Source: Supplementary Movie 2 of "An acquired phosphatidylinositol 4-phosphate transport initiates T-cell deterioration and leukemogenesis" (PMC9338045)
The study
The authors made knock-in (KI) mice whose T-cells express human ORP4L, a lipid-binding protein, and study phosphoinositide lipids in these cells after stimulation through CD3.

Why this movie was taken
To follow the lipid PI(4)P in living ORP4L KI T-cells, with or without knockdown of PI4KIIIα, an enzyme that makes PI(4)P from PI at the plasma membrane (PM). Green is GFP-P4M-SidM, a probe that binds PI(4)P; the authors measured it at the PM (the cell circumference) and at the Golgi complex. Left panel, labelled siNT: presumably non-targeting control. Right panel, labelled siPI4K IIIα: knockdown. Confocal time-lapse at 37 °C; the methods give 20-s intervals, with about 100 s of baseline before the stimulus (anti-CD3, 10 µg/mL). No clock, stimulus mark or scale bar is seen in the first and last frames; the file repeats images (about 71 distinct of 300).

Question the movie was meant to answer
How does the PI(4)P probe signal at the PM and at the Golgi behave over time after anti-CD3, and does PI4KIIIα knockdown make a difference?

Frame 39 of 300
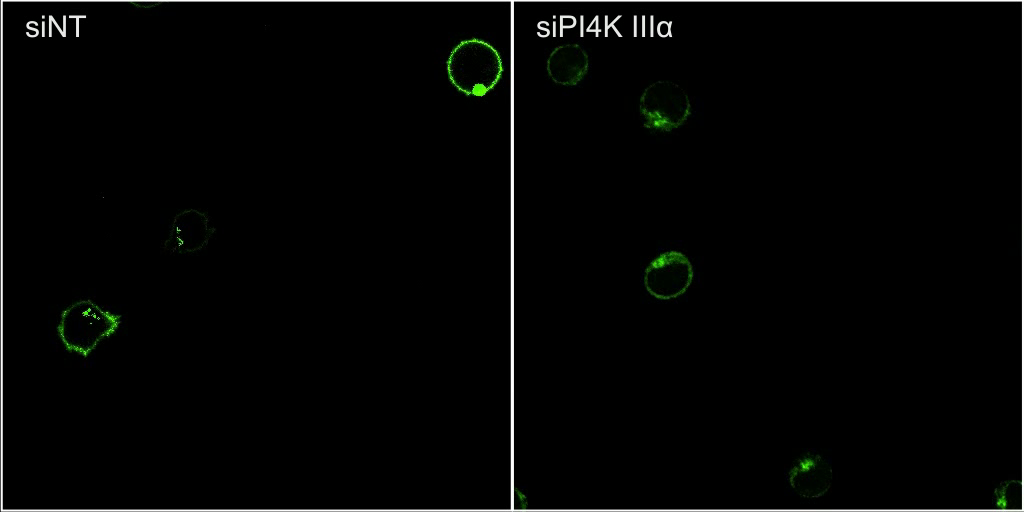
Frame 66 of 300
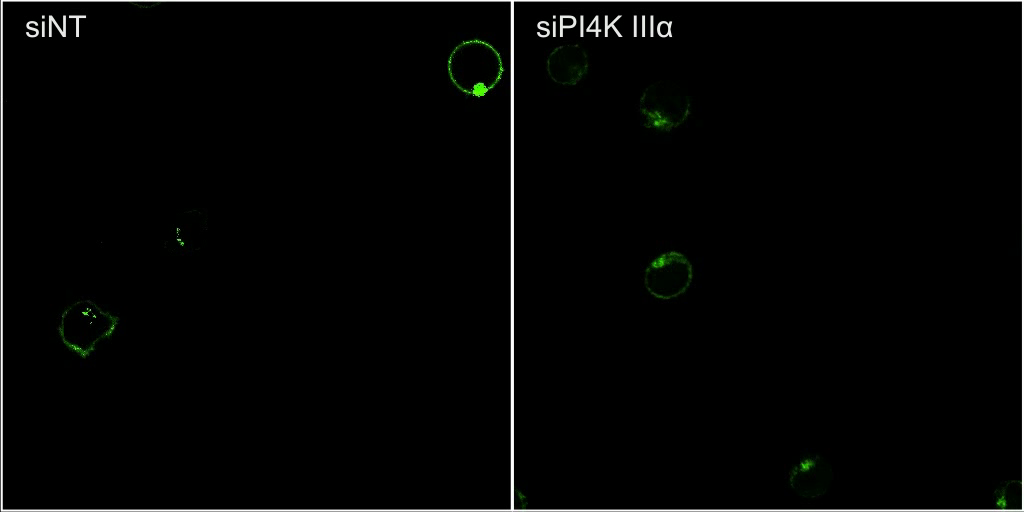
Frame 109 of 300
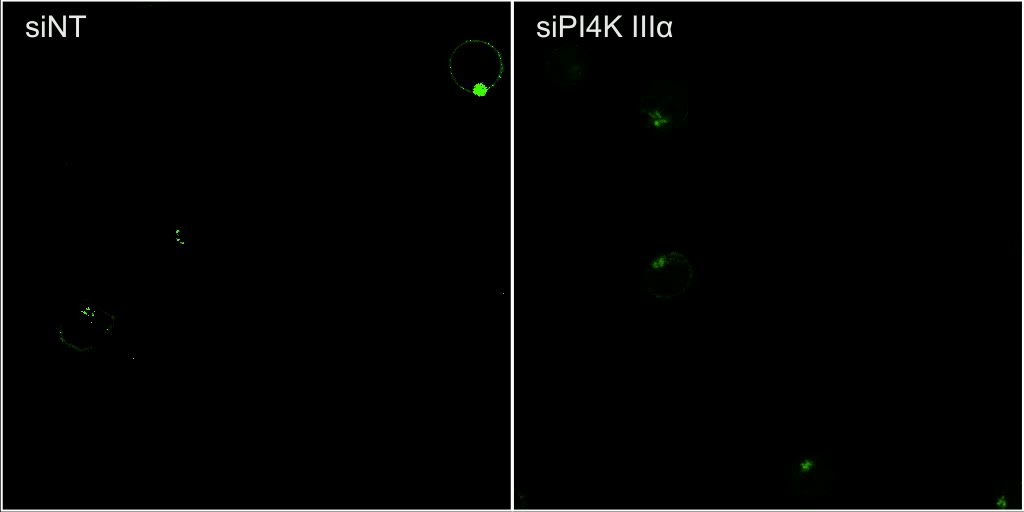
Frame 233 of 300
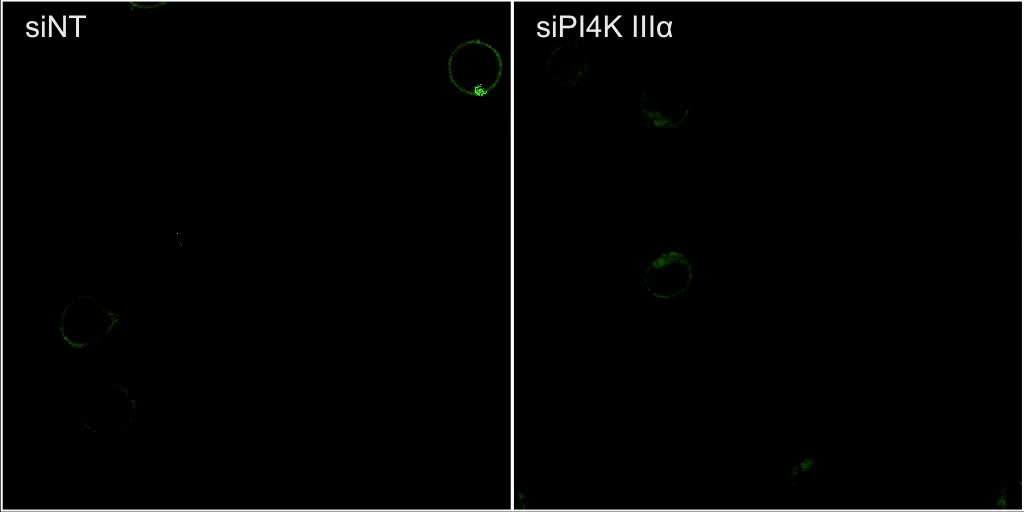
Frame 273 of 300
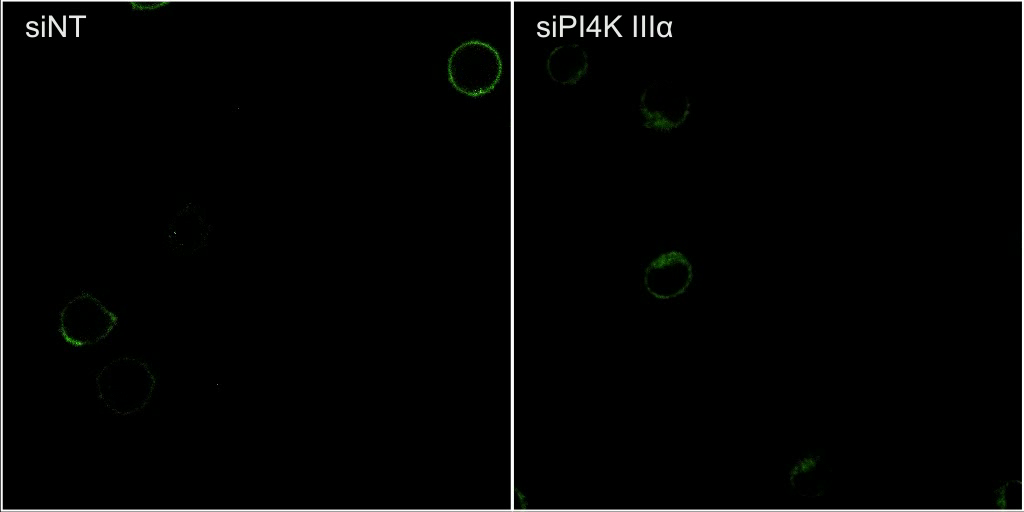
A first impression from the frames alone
PM and Golgi PI(4)P pools run down in sequence, and only the PM pool comes back. Seen: rims fade first while Golgi spots persist (frames 39-137). Golgi spots then become very faint (frames 154-231), and the rims refill (frames 223-300). Inference: Golgi PI(4)P may be spent, exported or traded by lipid exchange to support PM recovery, or stimulated Golgi PI4-kinase activity may be low. The order is the same with and without PI4KIIIα knockdown, which fits a Golgi-linked supply but does not show one. Bleaching could explain part of the one-way Golgi loss. The nearly constant diameter of the round cell does not exclude a small focus shift: for a sphere, a 2% change allows a displacement of about 0.2 radius from the equator, which hardly affects a rim but could remove a tiny spot from the plane.

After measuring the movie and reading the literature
Golgi lipid signal fades late, stays low
In stimulated T-cells a lipid marker fades at the cell edge before it fades in the Golgi (5 of 6 measured cells clearly), and the edge later brightens partly; the paper already reports this, and bleaching or imaging changes could cause part of it.

What this movie lacks matters most: there is no unstimulated control, independent Golgi marker or z-stack. The cause of Golgi fading therefore cannot be decided.

The sequence itself is largely there. In 5 of 6 measured cells the PI(4)P probe clearly fades at the rim before the Golgi; the sixth is weak. Rims halve at frames 31-49, Golgi cores in four knockdown cells at 89-96, and control Golgi spots at about 131-136 by a motion-tolerant measure. Two cautions apply. Four of these six Golgis are partly saturated at the start, which delays their apparent loss. In the two unsaturated cells one of two measures gives only a 5- or 15-frame lag. The brightest control cell was excluded for saturation.

Rims return in 6 of 6 cells, but only to 8-34% of the start. 'Only the membrane returns' is too strong. Raw Golgi-region signal also rises in 4 of 4 knockdown cells. After subtracting a surrounding ring, the compact core stays low in 3 of 3 tested, so the rise is diffuse or from nearby membrane. Movie 3 repeats rim-first fading in 2 of 3 cells and rim return in 3 of 3, but the Golgi mask stays low in only one.

Three measurements speak against reading Golgi loss simply as lipid spent on the membrane. In the three knockdown cells the core excess is almost flat while the rim refills (27 to 25, 30 to 30, 35 to 26). Interior and whole-cell signal fall together with the rim, although released probe should enter the cytosol; clipped blacks may hide it. Two bright spots outside the main cells in Movie 3 fade almost completely and never return, which suggests bleaching, though their identity is unknown. In favour, one control Golgi falls as its rim rises, and the authors' OSBP and PI4KIIα perturbations support Golgi supply.

The paper already reports the sequence. It describes PM recovery with continuous Golgi decline, unaffected by PI4KIIIα knockdown, and plots both in Fig. 1f; Fig. 3c repeats it. Golgi-to-membrane export is its central model. Its plot does not show the late diffuse rise in knockdown cells, though its strip does. Nir3-dependent supply from the ER is a known alternative in T cells.

Verdict: observation mostly right and already published; mechanism open. An unstimulated series at equal laser dose, with z-stacks and a Golgi marker, would decide.

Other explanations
1. Net Golgi-to-PM PI(4)P export by ORP4L/OSBP explains the Golgi loss, as the authors conclude (~20%). For: their perturbations and OSBP timing in Fig. 3c; round siNT Golgi falls 88 -> 43 between frames 197 and 248 while its rim rises 10 -> 26. Against: in KD2-4 most core loss comes before refill, and core excess hardly falls during refill (27 -> 25, 30 -> 30, 35 -> 26).
2. Mainly bleaching plus a later focus or gain change (~20%). For: joint loss of rim, interior and total in all cells measured; non-returning spots; start of fading at frame 1. Against: rims return while spots stay dark; different rates within a cell, although saturation and clipping distort these.
3. Golgi spots left the plane, as sole cause (~5%; contribution not excluded). For: three siNT Golgis drop around frames 130-156; jitter correlated in 1 of 3 pairs (r=0.33, p=0.005; others r=0.20, p=0.09 and r=0.03, p=0.80). Against: gradual loss in KD cells and late loss in Movie 3. The near-stable radius does not exclude a small shift.
4. Golgi PI(4)P hydrolysis or low PI4-kinase supply without export: not separable here; part of the mixture.

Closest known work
Nearest, opened: PMC9338045 (source): same cells, probe, sequence, Golgi decline and Golgi-supply model. Left as new: only the late diffuse return in KD cells (raw rise 4 of 4; core excess flat in 3 of 3 tested), which may be an ROI or optical effect. PMC9810531 (opened, keyword passages): after TCR stimulation PIP2 is replenished from ER-derived PI through Nir3; same stimulus class, different route. Abstract openings only, not opened: PMC6726460, Golgi PI4P hydrolysis by PLCε in cardiac myocytes (hydrolysis, not export); PMC10664280, OSBP/PI(4)P waves at ER-TGN contacts in epithelial cells.

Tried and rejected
First ROIs mixed rim into the big siNT Golgi and included the white border in KD4 and KD5 (false plateau of ~156-190); redone for KD4 in a check, KD5 dropped. Movie 3 c2 and early c1/c3 traces are distorted by motion and loose masks. Synchronous Golgi jitter as a focus test was inconclusive: 1 of 3 pairs. Pure gain change rejected because 2 of 2 spots stay dark while rims rise. 'Continuous Golgi spending during refill' not supported in KD2-4: core excess nearly flat. Literature searches (7) found no closer paper than the source.

